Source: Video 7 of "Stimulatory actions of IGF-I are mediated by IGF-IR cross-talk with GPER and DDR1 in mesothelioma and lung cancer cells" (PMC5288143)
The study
The authors treat IST-MES1 human malignant mesothelioma cells and A549 lung cancer cells with the growth factor IGF-I or with collagen I, and test the roles of three receptors: IGF-IR, GPER and the collagen receptor DDR1.

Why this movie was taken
It is one of twelve movies of IST-MES1 cells used to look at cell motility. Videos 1-6 concern IGF-I, collagen I and a DDR1 inhibitor; Videos 7-12 concern IGF-I and shRNA knockdown of IGF-IR or GPER, with an unrelated shRNA as control. The file has no caption and the frames shown carry no treatment label; file order suggests the first of the knockdown set, but the exact shRNA and treatment are unsure. Single panel, greyscale transmitted-light-type image, with no fluorescent marker described. Images were recorded every 10 min for 8 h on a heated stage (37 °C, 5% CO2). No clock is seen. Scale bar 200 µm.

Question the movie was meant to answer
How much, and in what way, do the cells move and change shape over the recording under this condition?

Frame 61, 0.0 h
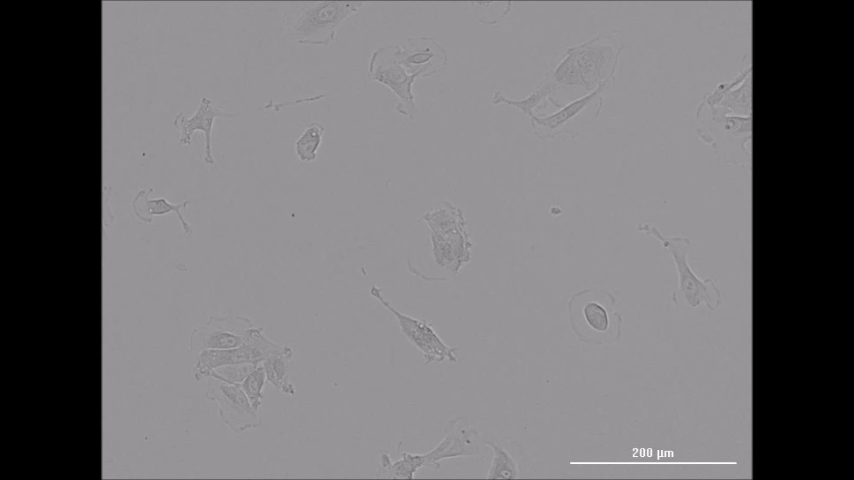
These are IST-MES1 mesothelioma cells, tumour cells of the mesothelial lining, crawling on a flat substrate. Such cells generally move by polymerising actin to push out a thin lamellipodium, gripping the substrate through integrin adhesions, and using myosin contraction to drag the body and release the tail. IGF-I acting on IGF-IR can drive this cycle through PI3K and MAPK signalling; GPER and DDR1 are the study's candidate partners. The title card that opens the file reads "VEHICLE/ ShRNA", presumably the unrelated control shRNA without IGF-I. These cells should therefore keep both IGF-IR and GPER and show the baseline against which stimulation and knockdown are judged.

At the start the population is sparse and attached, with varied shapes. The spindle cell in the close-up has a long narrow process at one end and a ragged, spiky edge at the other, suggesting a tail and a front, although a single frame cannot prove direction. Several cells spread broad lamellae so thin that only their curved rims show. One cell has a compact body ringed by lamella on all sides, so it has no clear front. Others press together in a small island, where contact may restrict protrusion to the free edges. Most cells thus seem equipped to migrate; movement itself remains to be seen.

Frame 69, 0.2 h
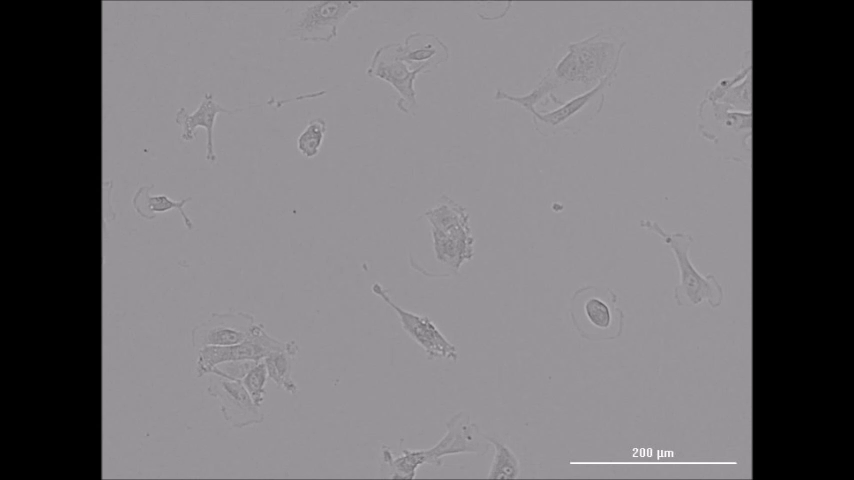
Over these ten minutes the cells remodel their edges but do not measurably travel. Cells and loose debris shift together by about 5 µm, so that displacement is stage drift rather than migration.

The spindle cell loses some of the fine spikes at its ragged end, leaving it blunter, while its long process stays in place and ends in a rounder knob. The small cell of the upper pair shows a smoother, more continuous lamellar rim. Such changes fit actin protrusions being built and withdrawn within minutes, whereas moving the whole body also needs adhesions to turn over and the rear to release, which usually takes longer. Slight focus change could sharpen some of the thin rims, so I would not read those as new spreading.

The cell ringed by lamella keeps its compact body central, still without a clear front, and the island stays together. The spindle cell's presumed front and tail remain unproven, and one interval says nothing about treatment.

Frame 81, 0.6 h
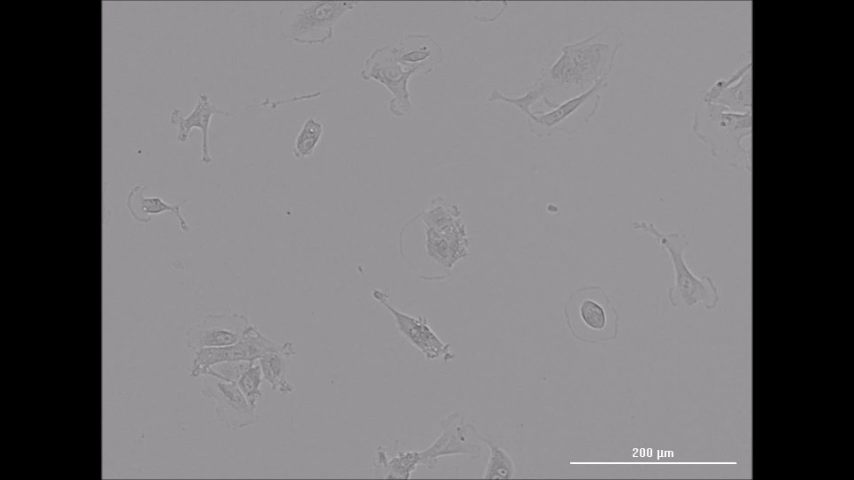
Some cells now break symmetry: parts of them move relative to the substrate, while most bodies still only follow a shared stage drift of about 7 µm. In the spindle cell, the knobbed end of the long process pulls in steadily, by roughly 8 µm over about 20 minutes once drift is removed, and its gap from a small fragment beyond it widens. The ragged end holds its ground or gains slightly, so the cell shortens. This supports the earlier guess that the process is a tail, probably shortened by myosin contraction as its adhesions yield.

The large central cell keeps its body in place while a curved lamellar rim comes into view along one flank within the first 10-20 minutes. The rim already visible farther round advances less than 2 µm, so this is either a newly opened sheet or one that focus had hidden. If the sheet is new, actin protrusion leads on that side, with traction on the body still to follow. One cell of the upper pair broadens its tapered end into a rounded lobe. The lamella-ringed cell remains unpolarised.

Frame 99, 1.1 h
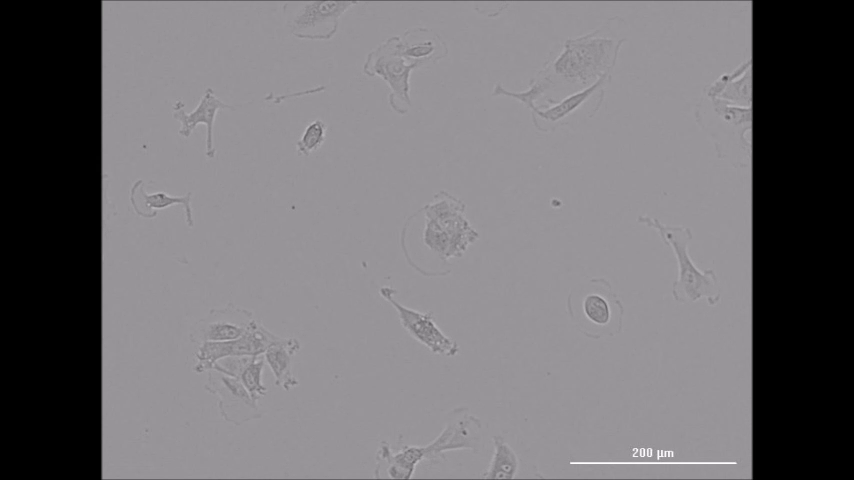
The cells keep remodelling their ends, but most bodies stay anchored, so protrusion and retraction are not yet adding up to travel. After a shared drift of about 9 µm is subtracted, the spindle cell's knobbed process pulls in another 6-7 µm while its opposite end only rounds off its spur. This pull is slower than before and still one-sided, which strengthens the tail reading, yet without an advancing front the cell is contracting more than migrating.

The large central cell's smooth lamella gains about 4 µm and its spiky side also pushes out by several micrometres. That weakens my earlier suggestion of a single leading side: actin-driven protrusions now seem to compete, leaving the body between them. The small compact cell above it shortens, mainly from one end, and sprouts short projections, probably as adhesions at that end yield; the early rounding that precedes division is possible but unproven. The lamella-ringed cell still has no front, and the island stays together.

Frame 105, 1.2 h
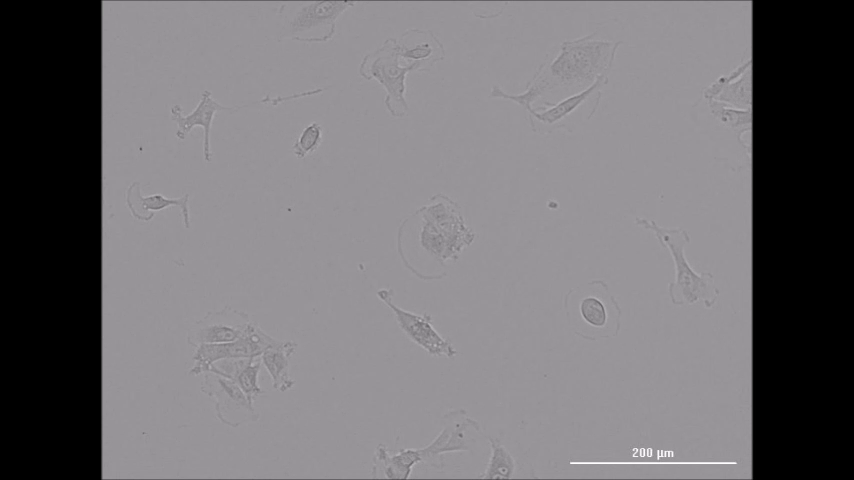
Little net motion occurs in these ten minutes: the cells keep reshaping their edges, but their bodies only follow a shared drift of about 5 µm. In the spindle cell, the knobbed process has paused, since its gap from the fragment beyond it no longer widens. The opposite end draws out into a slightly more pointed spur, a gain of at most 2-3 µm. The knob's adhesions are probably holding against myosin tension for now, so retraction looks episodic rather than steady.

The large central cell's broad smooth lamella stops advancing, while a spiky part of its upper margin becomes a smoother arc. This could be lamellipodial actin filling in between spikes, although a small focus change could exaggerate it.

The small compact cell remains oval and attached, with short projections splayed at one end; it has not rounded further, which gives no support to early division. The lamella-ringed cell still has no front.

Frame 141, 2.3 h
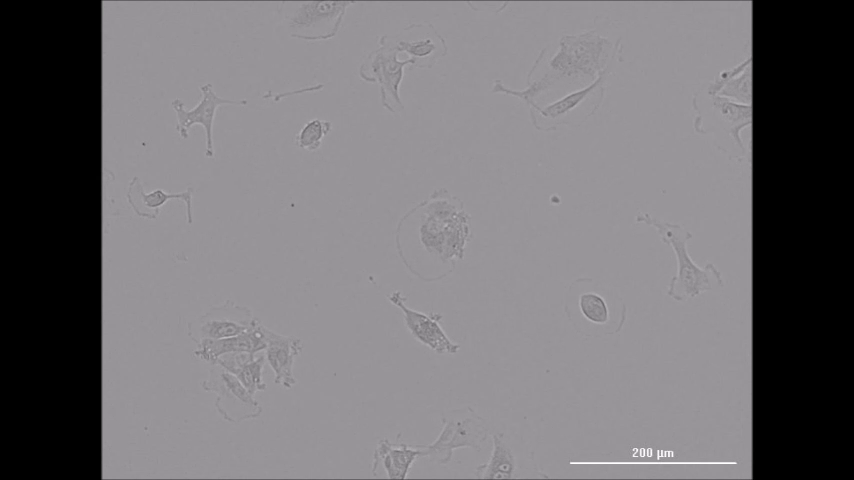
The spindle cell is still retracting its tail, and part of the rear now lets go. After subtracting a shared drift of about 7 µm, its knob has moved roughly 15 µm toward the body, while the opposite end barely advances. The small fragment beyond it holds still until about 1.9 h, then is pulled about 20 µm toward the cell along a thin thread. I therefore correct my earlier reading: it is probably the anchored tip of a retraction fibre still tethered to the cell. Late adhesion release under myosin or elastic tension would explain this fast recoil.

The star-shaped cell's long process, joined since the start to a beaded distal piece only by a barely visible thread, now ends in a blunt, dense tip. The piece stays put, so it is probably an old tail or retraction fibre still gripping the substrate. The upper pair's rounded lobe has collapsed to a taper. The large central cell draws in its spiky edge by about 9 µm while its smooth lamella advances a further 5-7 µm, again favouring that side as the front. The lamella-ringed cell's body becomes pointed, a possible start of polarisation. Retraction outpaces travel.

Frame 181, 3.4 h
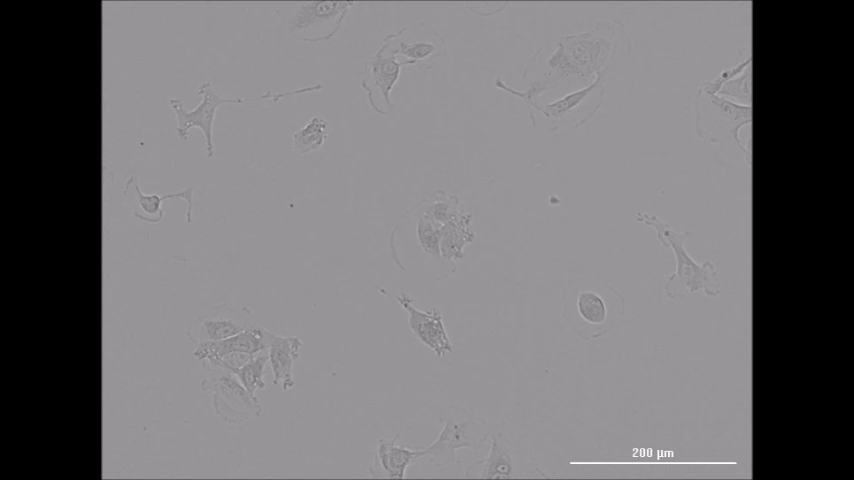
Cells are still reshaping more than travelling; shared drift is now only 2-3 µm. The spindle cell's knob draws in about 15 µm and the small tip about 25 µm, narrowing the gap along a visible thread. This supports a tethered retraction fibre under sustained tension. The opposite end also loses its spur and becomes blunt, so it is not a productive front: the cell mostly shortens, its body shifting only about 5 µm.

The cell with the bent process gives better evidence of traction, as its body moves roughly 10 µm while the rear process stays anchored and its neck lengthens. Its single crescent lamella splits: one end shrinks to a narrow strip and the other becomes the new front, so the cell turns as it advances. Competition between protrusions for actin could explain that.

Clefts now divide the large central "cell", so I correct myself: it is probably several pressed-together cells. A fine thread still joins the star-shaped cell's process to its distal piece.

The small compact cell becomes flatter and ragged, arguing against mitotic rounding. The upper pair's taper broadens into a lobe again, while the lamella-ringed cell's body loses its points, so its polarisation did not hold.

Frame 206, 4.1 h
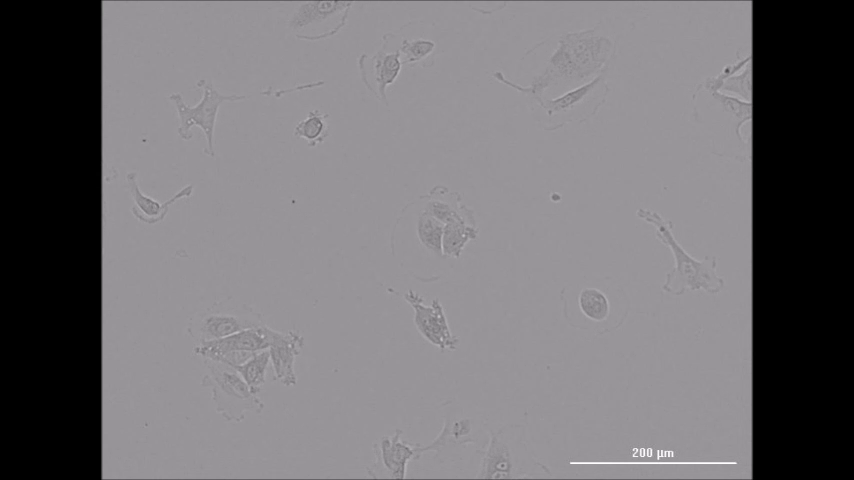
The compact cell above the pressed-together group rounds up: it stays flat and ragged until about 3.9 h, then within 10-20 minutes becomes a small sphere with a sharp rim and short knobs around it. Cortical contraction with adhesion loss would explain this. My dismissal of mitotic rounding was therefore premature, though blebbing contraction or early death fit as well; later spreading or division would decide.

The bent-process cell releases its rear grip. The hooked arm persists to 3.9 h, is a short stub by 4.0 h and is gone by 4.1 h, leaving a straight, thicker process, as expected when tension outlasts adhesions. The body advances about 8 µm after drift correction, and the strip left from its old front becomes a second arm with a dark tuft at its tip.

The spindle cell's knob and tethered tip each move about 6-7 µm forward, while its opposite end gains roughly 5 µm, slightly better evidence of slow travel. The granule-bearing cell at the field's lower edge is losing its broad sheet and gathering into a small body linked to its neighbour by a thin strand. In the central group, a smooth lamella replaces much of the spiky edge, so protrusion there has revived. The upper pair's larger cell narrows and draws away from its partner; the lamella-ringed cell stays unpolarised.

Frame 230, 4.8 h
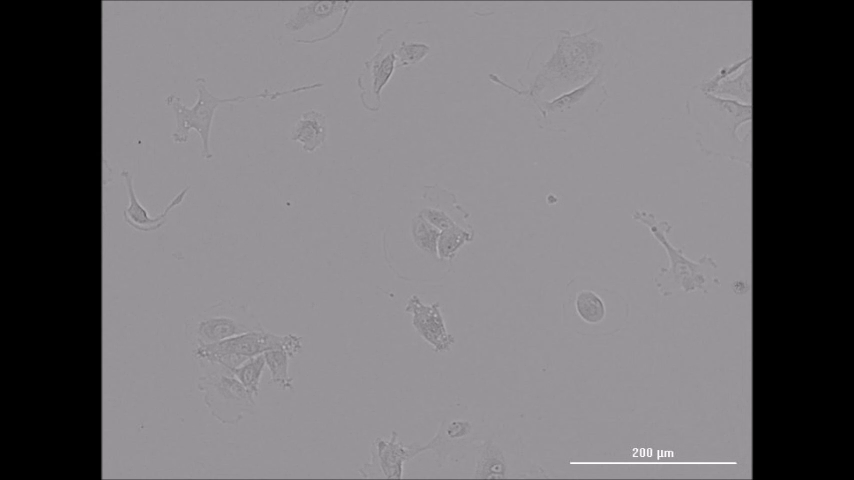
The compact cell reverses its rounding without dividing: it stays small and sharp-rimmed to 4.3 h, flattens by 4.4 h and is a ragged, spread cell by 4.8 h. This argues against mitosis and death, and favours a brief cortical contraction followed by re-adhesion, probably as actomyosin tension relaxed and new protrusions gripped.

The bent-process cell keeps migrating. After a shared drift of about 6 µm is subtracted, its crescent lamella gradually gains 6-7 µm and its body shifts about 9 µm. The two arms behave differently. The newer arm lengthens outward by about 7 µm, so it is protruding. The old rear arm's tip stays fixed while its neck draws out and the tip thins, consistent with tension between traction and anchorage.

The spindle cell's rear knob pulls in roughly 8-10 µm and its small tip about 7 µm, while the opposite end stalls, so contraction again exceeds travel. The star-shaped cell's process now extends along its thread to reach the distal piece. The granule-bearing cell at the field's lower edge completes its contraction into a compact oval body, still on its strand. The upper pair's taper refills into a lobe, while that cell's body narrows to a spindle; the lamella-ringed cell stays unpolarised.

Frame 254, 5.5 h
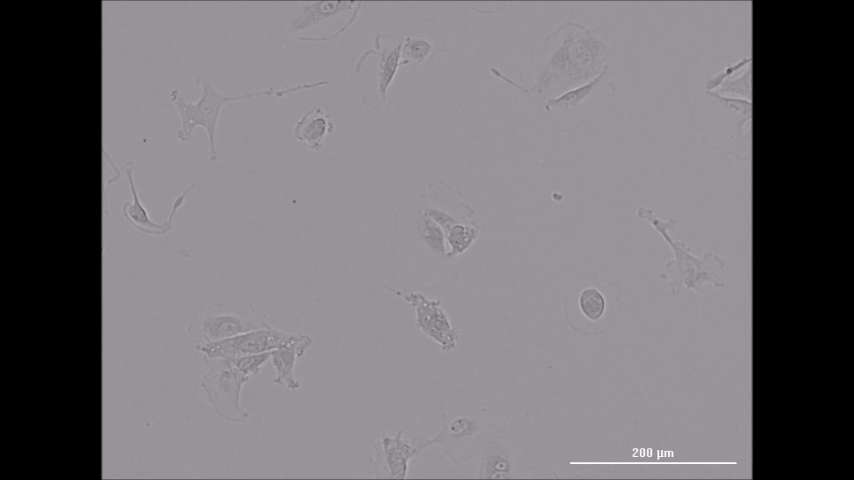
The spindle cell stops retracting and reverses. After a shared drift of about 7 µm is subtracted, its tethered tip stays fixed while the presumed rear sends short projections about 10 µm back toward it, and the opposite end gains only 4-5 µm. I therefore correct the fixed front-tail reading: this end can both contract and protrude, probably regrowing along its retraction fibre.

In the island, the wedge-shaped middle cell withdraws its lower end by roughly 20-25 µm within 10-20 minutes, then stays compact. This fits sudden adhesion release under tension, while the neighbour below keeps a smooth, tapered lamella.

The bent-process cell shifts its body another 6 µm or so. Its newer arm grows about 9 µm farther and opens a small fan at the tip, so actin protrusion continues there too. The tip of the thinning rear arm holds while that arm's swelling moves about 8 µm inward, so traction against anchorage continues.

In the central group, one cell's body becomes rounder and sharply outlined by 5.5 h, widening the cleft beside it, probably through contraction. The upper pair's lobe narrows again. The lamella-ringed cell remains unpolarised.

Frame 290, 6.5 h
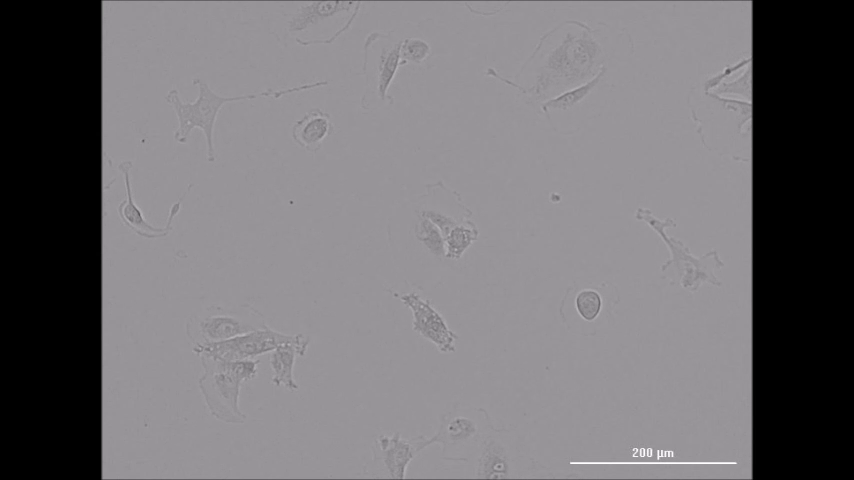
The clearest new event is a release in the island. The wedge-shaped middle cell lets go at its inner end and pulls back by roughly 20-25 µm between 6.3 and 6.5 h, after a shared drift of about 3 µm is subtracted. It leaves a gap below the long cell and becomes dense and blunt-edged with short spikes, as expected when adhesions fail under actomyosin tension. Loss of a contact with the long cell could do the same.

The images shown at about 5.8, 6.0 and 6.1 h are exact repeats of those at 5.1, 5.3 and 5.6 h, so the central group's rounded cell only appears to flatten and contract again. In the images that are new, it stays compact and sharply outlined, then turns knobby by 6.5 h. Elapsed time is also less certain from here.

The small compact cell loses its knobs late in the interval and gains a smooth, continuous lamella, so actin protrusion is probably replacing scattered attachments. The bent-process cell's body advances another 5 µm or so with its rear arm tip anchored. The spindle cell barely moves. The lamella-ringed cell's body becomes shield-shaped and its rim uneven, a tentative asymmetry only. In the upper pair, a broad lamellar rim now spans the curled arm, though sharper focus may exaggerate it.

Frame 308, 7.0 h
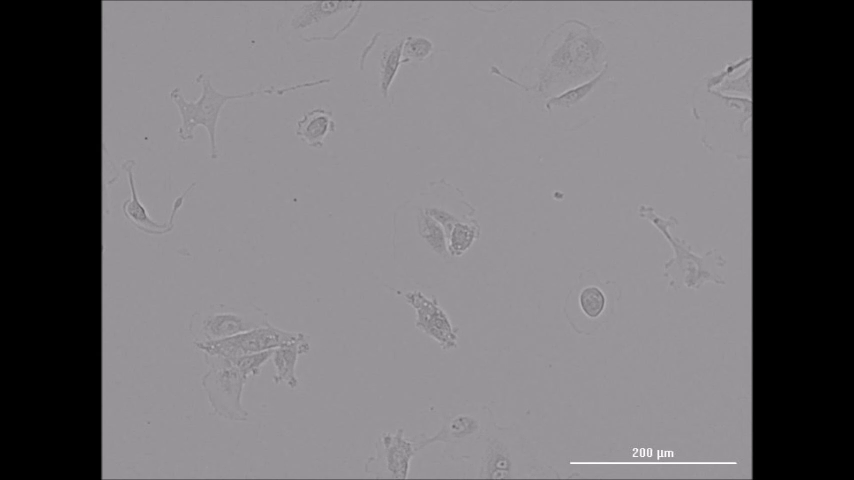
The island's wedge-shaped cell does not demonstrably regain its grip in this interval. The images at 6.8 and 7.0 h are exact repeats of those at 5.5 and 6.3 h, before the recoil, so its apparent stretch back beneath the long cell is a step back in the sequence rather than new protrusion. The same holds for the compact cell's return to knobs, the central cell's smoother outline and the lamella-ringed cell's oval body.

The one new image, at about 6.6 h, shows the release going further. The wedge-shaped cell is denser and more drawn in, and the gap below the long cell is wider. A thin sheet still joins the two on the other side of that gap, so detachment is local. Actomyosin tension pulling against this remaining hold would fit.

In that image the compact cell keeps its smooth lamella, and the lamella-ringed cell keeps its shield shape. The bent-process cell's body moves only 2-3 µm and the spindle cell hardly at all, so nothing new points to faster migration.

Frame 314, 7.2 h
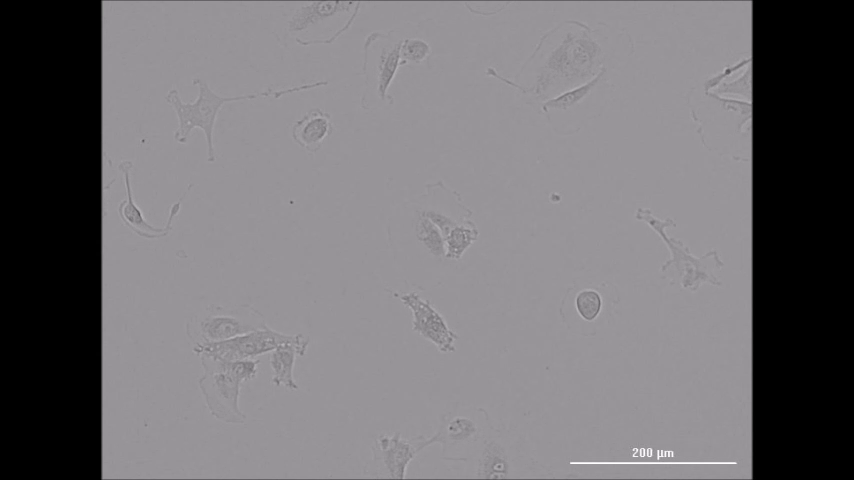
Nothing new happens in this step: the image at 7.2 h exactly repeats the one at 6.5 h, just as the image at 7.0 h repeats the one at 6.3 h. The wedge-shaped cell's recoil of 20-25 µm from beneath the long cell is therefore the single earlier release shown a second time. It is not evidence that the cell regained its attachment and lost it again.

The same applies to the central group's rounded cell turning knobby, the compact cell's rim filling in, the broader lamella along the upper pair's curled arm and the lamella-ringed cell's shield shape. All are states already described. The replay does show how fast the release was: the inner end is still stretched out in one image and fully withdrawn in the next. That fits sudden failure of adhesions or of a cell contact under tension better than slow disassembly.

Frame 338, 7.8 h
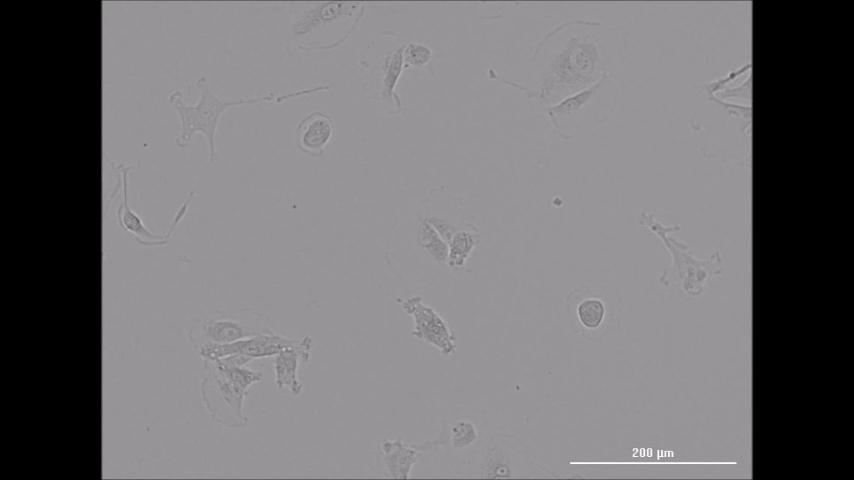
New images resume, and the island's wedge-shaped cell slowly respreads after its release. It flattens from its dense, drawn-in state by 7.5 h and pushes its pointed inner end out by only about 5 µm, after a shared drift of about 6 µm is subtracted. The thin sheet joining it to the long cell persists without closing the gap, so recovery is partial, probably actin protrusion beginning to re-engage the substrate.

The small compact cell completes its lamella: the remaining beads along the rim merge by 7.8 h into a smooth, continuous ring.

The bent-process cell resumes travel. Its crescent front and bent arm base move forward roughly 6-10 µm, and its body follows by about 7 µm while the rear arm tip holds. The lamella-ringed cell's body shifts about 5 µm within its ring, keeping a shield shape but still no clear front. The spindle cell's tethered tip stays fixed and its far end draws in a few micrometres.

Apart from the bent-process cell, this activity has produced little net migration. Vehicle-treated cells with control shRNA thus have a low, uneven baseline motility, though one field is a small sample.

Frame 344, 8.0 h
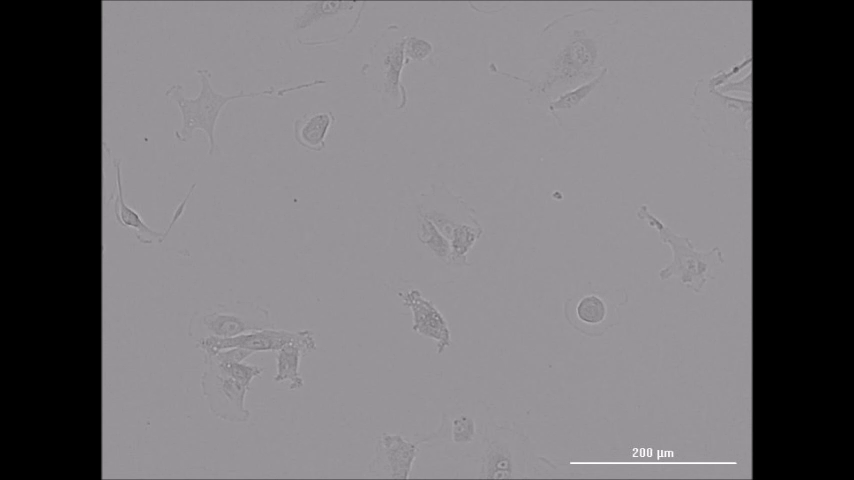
The recording ends with the cells still respreading locally and barely relocating. In the island, after a shared drift of about 7 µm is subtracted, the thin sheet between the wedge-shaped cell and the long cell holds. The long cell's knobby free end fills in as a broader lamella.

The central group's ragged cell swaps its lower knobs for a thin sheet and becomes flatter, probably as actin protrusion restores adhesion after contraction. Softer focus may exaggerate the flattening. The small compact cell does the reverse on one flank: its ring of lamella withdraws there while persisting opposite, leaving a wedge. This asymmetry could be the start of polarity, but its body has not moved.

The spindle cell's far end draws out a spur of about 5-7 µm while its tethered tip stays fixed. The lamella-ringed cell's body turns rounder again, without a front.

Over the recording, motility in these control-shRNA, vehicle-treated cells is mainly protrusion, contraction and release that rarely become directed migration. Whether IGF-I raises it, and through which receptor, needs the stimulated and knockdown recordings.

